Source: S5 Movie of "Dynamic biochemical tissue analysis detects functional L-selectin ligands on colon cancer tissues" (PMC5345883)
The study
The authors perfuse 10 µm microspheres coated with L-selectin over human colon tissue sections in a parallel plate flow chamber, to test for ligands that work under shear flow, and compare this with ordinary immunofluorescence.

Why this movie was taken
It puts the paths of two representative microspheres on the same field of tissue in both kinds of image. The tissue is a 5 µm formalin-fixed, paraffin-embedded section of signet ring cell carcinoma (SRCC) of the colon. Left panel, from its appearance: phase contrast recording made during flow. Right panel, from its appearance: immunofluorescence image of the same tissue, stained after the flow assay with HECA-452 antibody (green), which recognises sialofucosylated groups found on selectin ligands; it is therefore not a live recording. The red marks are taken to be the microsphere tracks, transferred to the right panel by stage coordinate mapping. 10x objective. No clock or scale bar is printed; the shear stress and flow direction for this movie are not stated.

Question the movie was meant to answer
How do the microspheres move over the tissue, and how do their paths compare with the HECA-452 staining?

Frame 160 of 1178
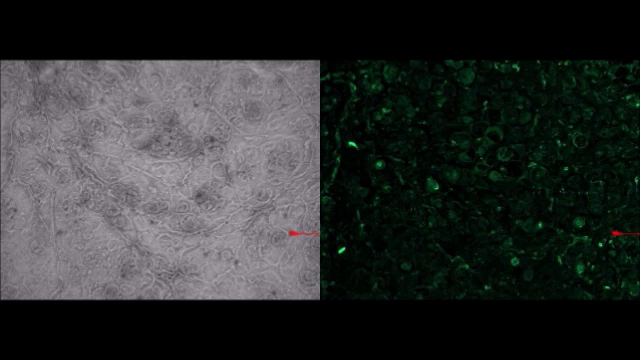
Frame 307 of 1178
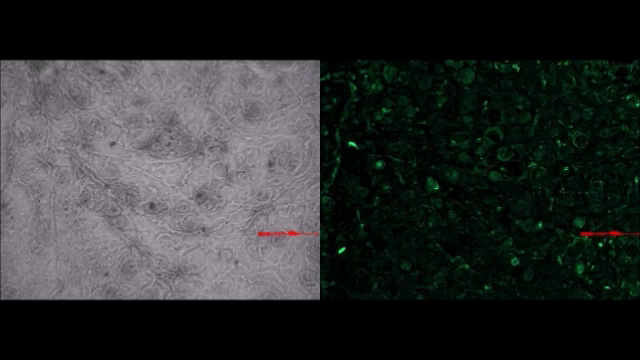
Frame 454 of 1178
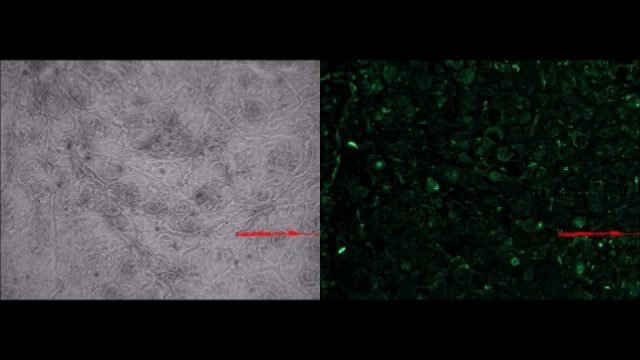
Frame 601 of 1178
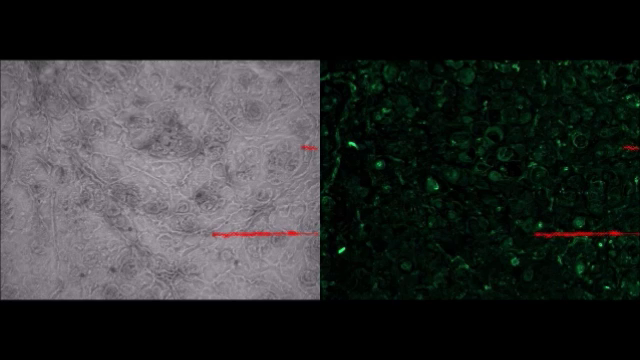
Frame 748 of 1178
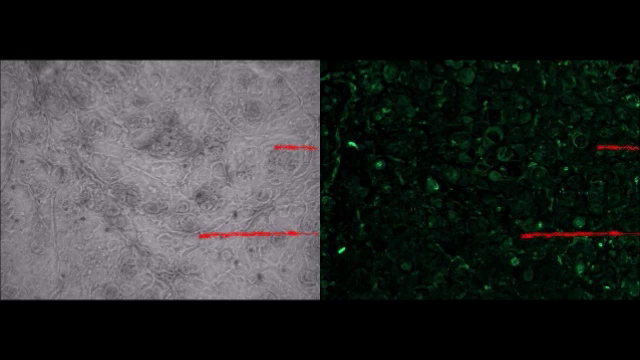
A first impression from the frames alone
Slow rolling and near-stops occur over dim HECA-452 tissue. Seen: the first sphere brakes over weakly stained tissue, nearly halts about three diameters past a bright spot (frames 673-706), and ends almost still over nearly unstained tissue. The second has its longest stall (about 748-807) in a dim patch before the ring-stained cell. Established: L-selectin can use sulfated and other sialylated glycans, and scaffold and density also matter. Inference: functional ligand here is either very sparse epitope or a form HECA-452 does not report. A constant mapping offset is the main technical rival.

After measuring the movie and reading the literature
Bead tracks sit on a misaligned stain map
Selectin-coated beads really do slow and briefly stall on the tumour section, but in the one movie with a stain picture that picture is rotated and shifted by several bead widths, so "stalling where stain is dim" cannot be read from it.

What is missing comes first: no second stained movie exists, full-resolution images are not available, and no glycan treatment was done on this field. The claim that stalls mark ligand unseen by HECA-452 therefore cannot be tested properly here.

L-selectin spheres roll over this signet ring carcinoma in a stop-and-go manner. Tracking both marked spheres gives five stalls. The lower sphere's near-stop is real: 0.7 px in frames 673-706 against a mean of 0.143 px per frame. The upper sphere is slowest at 769-789. The lower sphere does not end almost still. As displayed, 3 of 5 stalls lie over the dimmest third of the stain and 2 of 5 over the brightest quarter. Along both paths dwell and stain are uncorrelated (Spearman -0.03, 57 bins).

The larger problem is the map. Tracks are copied at nearly the same panel coordinates left and right. Yet tissue and stain do not correspond as displayed (r 0.006). They match after about 6 deg rotation and 16-18 px central shift: r -0.343, against about -0.17 for 3 of 3 flipped images, with 4 of 4 quadrants negative. A route through the hIgG movie's phase image agrees within about 4 px. Along the paths the error is 12-36 px, roughly 45-140 um. After correction 0 of 5 stalls are in the dimmest third and 5 of 5 are at or above the median, but dwell still does not correlate (-0.05).

Some results went against this. Shift-only fits of the left and top parts gave other offsets, and the finest detail alone did not beat flipped images. Several pixels of error remain, so a true local link is not excluded: sliding the map reaches 0.40-0.43, but equally -0.41.

The stain fits the hIgG movie's tissue view better (r -0.56, 1.6 deg). I infer, without proof, a neighbouring section; focus or remounting could contribute.

The rolling looks selectin-dependent: 24 slow tracks in S5, none in the two hIgG panels tested (sampling not identical); the paper adds EDTA, sialidase and antibody controls.

The paper already states that stain only partly correlates with rolling and that some rolling regions lack it (Figs 4, 5). Its 2019 successor says the same for P-selectin on serial sections. Hidden functional ligand may be true in general, but this movie does not show it. What is left is a caution about one SRCC overlay; MC and PC overlays were not tested.

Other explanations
1. Functional ligand HECA-452 does not report, or sparse epitope. For: 3 of 5 stalls are over the dimmest third as displayed; the source paper and the 2019 DBTA paper claim such mismatch. Against here: 0 of 5 dim after registration, no correlation, map misplaced. About 10% that this movie itself shows it; its truth in general is untested here.

2. A true positive dwell-stain link hidden by the offset. For: 5 of 5 stalls lie at or above the median after correction, and sliding gives up to 0.43 (0.46, 0.48 per path; dy -6, dx +12 from displayed) or 0.40 (dy +8, dx -2 from the registered position). Against: Spearman at the registered position is -0.05, the minimum of the same scans is -0.41, SD 0.15, so search alone gives such values. Not excluded; about 15%.

3. Non-specific sticking. hIgG: 0 slow tracks in 2 of 2 panels. S2 was decoded at every 3rd frame and S5 at every 2nd, so the linking limit was not identical; S1, decoded like S2, gave 86 but is contaminated by markers. The paper reports EDTA, sialidase and antibody blocks. About 5% as cause of the rolling; topography at single stalls is untested.

4. Marker artefact. Marks are placed each 0.33 s, so stalls rest on a few marks each; the 675-703 stall spans about three and appears in both panels. About 5% for that one; the shortest stalls are less certain.

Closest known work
Nearest: PMC5345883 (source, opened): the same claim on the same field with about twenty tracks, qualitative. Left as new: only the measured misalignment and the absence of dwell-stain correlation for two tracks.
PMC6560120 (opened; Sci Rep 2019): P-selectin probes adhere where HECA-452 does not stain and the reverse; stain explicitly on serial sections. Same conclusion, different selectin.
PMC5930952 (opened): E-selectin-Ig and HECA-452 staining differ on colon cancer sections; static.
PMC4694797 (abstract only): MUC16 and podocalyxin as E- and L-selectin ligands with distinct kinetics; cells, not tissue.

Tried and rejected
Translation-only registration: clear peak near dy -23 for most filters, but left, top and texture results disagreed; replaced by rotation and affine fits with flipped-image nulls. Direct S1-to-stain fit weak, probably from red tracks in the background. A larger dwell analysis from S1 panel A was started but not used, as tracks overlap. The S1 slow-blob count (86) is probably inflated by marker residue. Sliding the map to maximise correlation was no better than its negative extreme, so no offset was adopted from it.

